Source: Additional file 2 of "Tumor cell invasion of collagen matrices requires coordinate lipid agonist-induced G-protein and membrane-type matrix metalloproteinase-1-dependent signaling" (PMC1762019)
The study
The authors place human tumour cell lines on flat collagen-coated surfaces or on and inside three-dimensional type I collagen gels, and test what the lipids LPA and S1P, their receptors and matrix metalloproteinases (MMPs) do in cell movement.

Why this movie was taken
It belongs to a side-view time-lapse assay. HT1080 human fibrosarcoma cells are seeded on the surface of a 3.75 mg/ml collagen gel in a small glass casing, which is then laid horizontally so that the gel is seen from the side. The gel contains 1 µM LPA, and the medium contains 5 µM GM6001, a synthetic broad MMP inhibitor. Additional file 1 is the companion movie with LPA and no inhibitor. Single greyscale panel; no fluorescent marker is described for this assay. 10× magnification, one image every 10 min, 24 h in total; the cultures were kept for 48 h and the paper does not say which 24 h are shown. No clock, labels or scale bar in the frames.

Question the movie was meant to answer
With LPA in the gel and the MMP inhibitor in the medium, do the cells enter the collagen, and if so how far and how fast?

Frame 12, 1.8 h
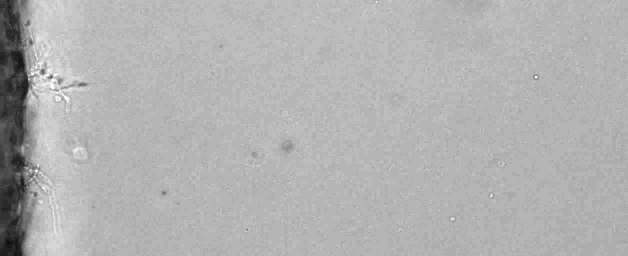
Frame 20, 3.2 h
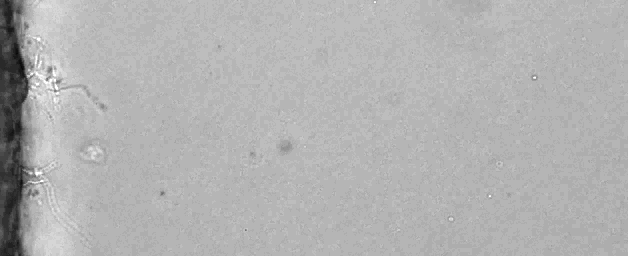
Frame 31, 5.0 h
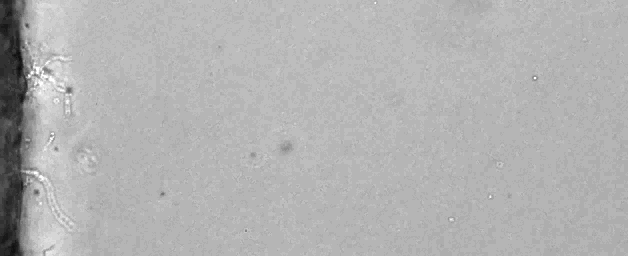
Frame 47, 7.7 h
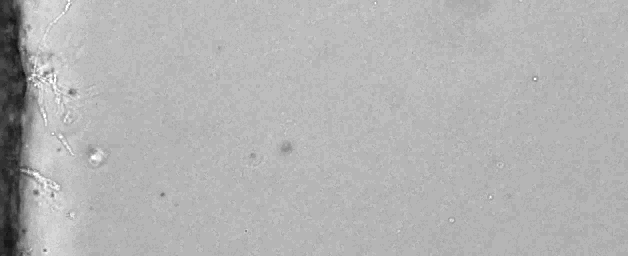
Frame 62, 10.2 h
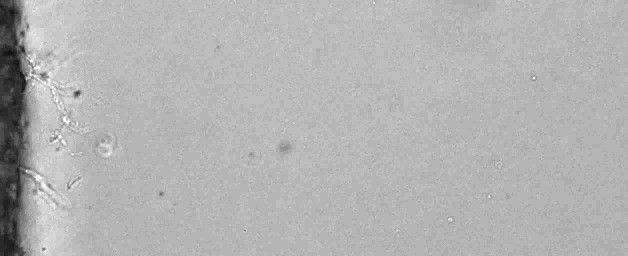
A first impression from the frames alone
A round cell travels smoothly inward and then back without spreading. Seen: between about 1.8 and 15.7 h the rounded cell shifts inward by roughly two of its own diameters, then returns by about one diameter by 20-21 h. The nearby round remnant and the rod's outer end stay almost in place, so whole-gel drift does not explain it. The notes recorded short steps and leaned toward death or defocus; the joined path is gradual and changes direction once. Established: tumour cells with MMPs blocked can switch to rounded, contractility-driven movement. Inference: this may be slow amoeboid movement that reverses as the LPA cue weakens or a pore closes. Passive carriage by neighbours' pulling or by local gel flow remains possible.

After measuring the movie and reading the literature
One rounded cell shuttles near the gel surface
With its collagen-cutting enzymes blocked, one cancer cell near the gel surface balls up, creeps inward with at least one clear retreat on the way, slides back and then briefly stretches inward again, ending little deeper than where it began.

What cannot be tested comes first. There is no ROCK inhibition, actin or death marker, and no bead in this cell's focal plane, so what drives the movement is unknown. The finding rests on one cell.

That cell does move. After registration on gel specks that stay within about a pixel, its centre goes from x=79 at frame 13 to 118 at frame 95 and back to 98 by frame 123, about 1.7 diameters in and 0.9 out. A second tracker with no hand seeds, run forward and backward, gives the same path to within 0-3 px.

The description needs correcting. There is a clear earlier retreat of 11 px at frames 22-29 and a smaller one of 5 px at 62-75. In frames 1-9 the same object is an elongated cell already reaching x=99-112; it collapses into a ball by frame 12. Its later maximum edge is 129, so only about 17 px of new depth is gained, less than one diameter. At frames 132-136 it pushes out a process again and then withdraws it.

The simplest account is a living cell that cannot widen the gel and moves in and out of space it had mostly reached before. Re-extension argues for life. A change-per-frame test is weaker support: the cell changes more than a static ring (5.8 against 2.7), but bright debris scores 4.7. Passive carriage has not been excluded: the tip of a neighbour's thread moves the same way (+5, then -7 px; level correlation 0.51), although step by step they are uncorrelated (-0.1) and the thread is already shortening before the cell's main return. Gel patches nearby do not shift, but many match poorly and lie in another focal plane. Amoeboid invasion, or travel along a cleft or the glass, also stays open. LPA fading is unneeded, since the first retreat is at 3.5-4.7 h.

Other movies: the in-and-out trip is seen in 0 of 4 opened. Its inward leg is seen in 1 of 2 round cells with TIMP-3, where surface and markers also converge. None of 12 embedded objects with GM6001 compares.

The paper says invasion is completely blocked, yet Fig 3D plots 40-60 um of stalled entry. Fig 7 shows an embedded cell turning back too. In the passages read, rounding and reversal are not described. The nearest paper opened, PMC6627020, reports HT1080 cells with GM6001 losing net progress while still moving in oscillations. What is left as new is a single, day-long surface example: modest interest.

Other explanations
1. Bleb-driven (Rho/ROCK) amoeboid invasion of fresh gel, about 11%. For: rounded while moving; the inward leg in 1 of 2 S8 cells. Against: only about 17 px beyond its earlier edge; blebs not resolved. Untested.
2. Movement on a free surface or cleft, e.g. gel against glass, about 12%. For: out of focus while neighbours are sharp; the paper shows 2D movement is MMP-independent. Against: slow (2-3 um/h) compared with 0.21 um/min in 2D. Depth unknown.
3. Passive carriage by neighbours or local gel strain, about 13%, raised after a check. For: a thread from a remnant points at the cell in f84-95, and its tip moves +5 px while the cell goes in and -7 px while it goes out. Against: step-by-step correlation -0.1; the thread is already shortening by f94-98, before the cell's main return at f106-123; the tip moves under half as far; gel patches 20-40 px away move 0-1 px, though many correlations are only 0.4-0.7, blank patches may lock on camera pattern, and the focal plane differs.
4. Dead cell or debris, about 3%: re-extension argues against it, but there is no marker.
5. Drift or focus artefact, about 1%.

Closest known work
PMC6627020, opened, nearest: HT1080 in 3D collagen with 5 uM GM6001; as confinement rises, net (beeline) migration falls while cell and nucleus keep moving, with speed oscillations and lateral 'swinging'. Same: line, inhibitor, motion with little net progress. Differs: embedded, nucleus tracked over hours at minute intervals, no LPA. Left as new: only a single-cell, about 20 h rounded in-and-out path at a gel surface.
PMC10753497, opened: MMP-inhibited cells move along clefts between collagen gels; matches rival 2, but collective, from spheroids.
PMC5660204, abstract opening only: MMP inhibition rounds cancer cells on stiff gels.
PMC7253430, abstract opening only: HT1080 can be made amoeboid in 3D collagen.
PMC1762019, source paper, opened.
Two ids tried from memory (PMC3691458, PMC2172637) were not in the open collection and carry no weight here.

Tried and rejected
Drift and duplicate frames: excluded. NCC shape-change as a life test: failed to separate cell from ring. Aligned residual: separates cell from ring and blank, but not clearly from bright debris. Gel-patch matching: no shift, but low correlations in blank gel. Neighbour-thread correlation: level 0.51, steps -0.1, so ambiguous and counted partly against active movement. S1 automatic front detection failed; scale is an eye estimate. S8 template tracking slipped to cell edges, redone with seeded centroids; those S8 seeds were placed by eye and not checked by a seedless run. My earlier suggestion that the S8 cell makes this more than a one-movie curiosity is withdrawn.

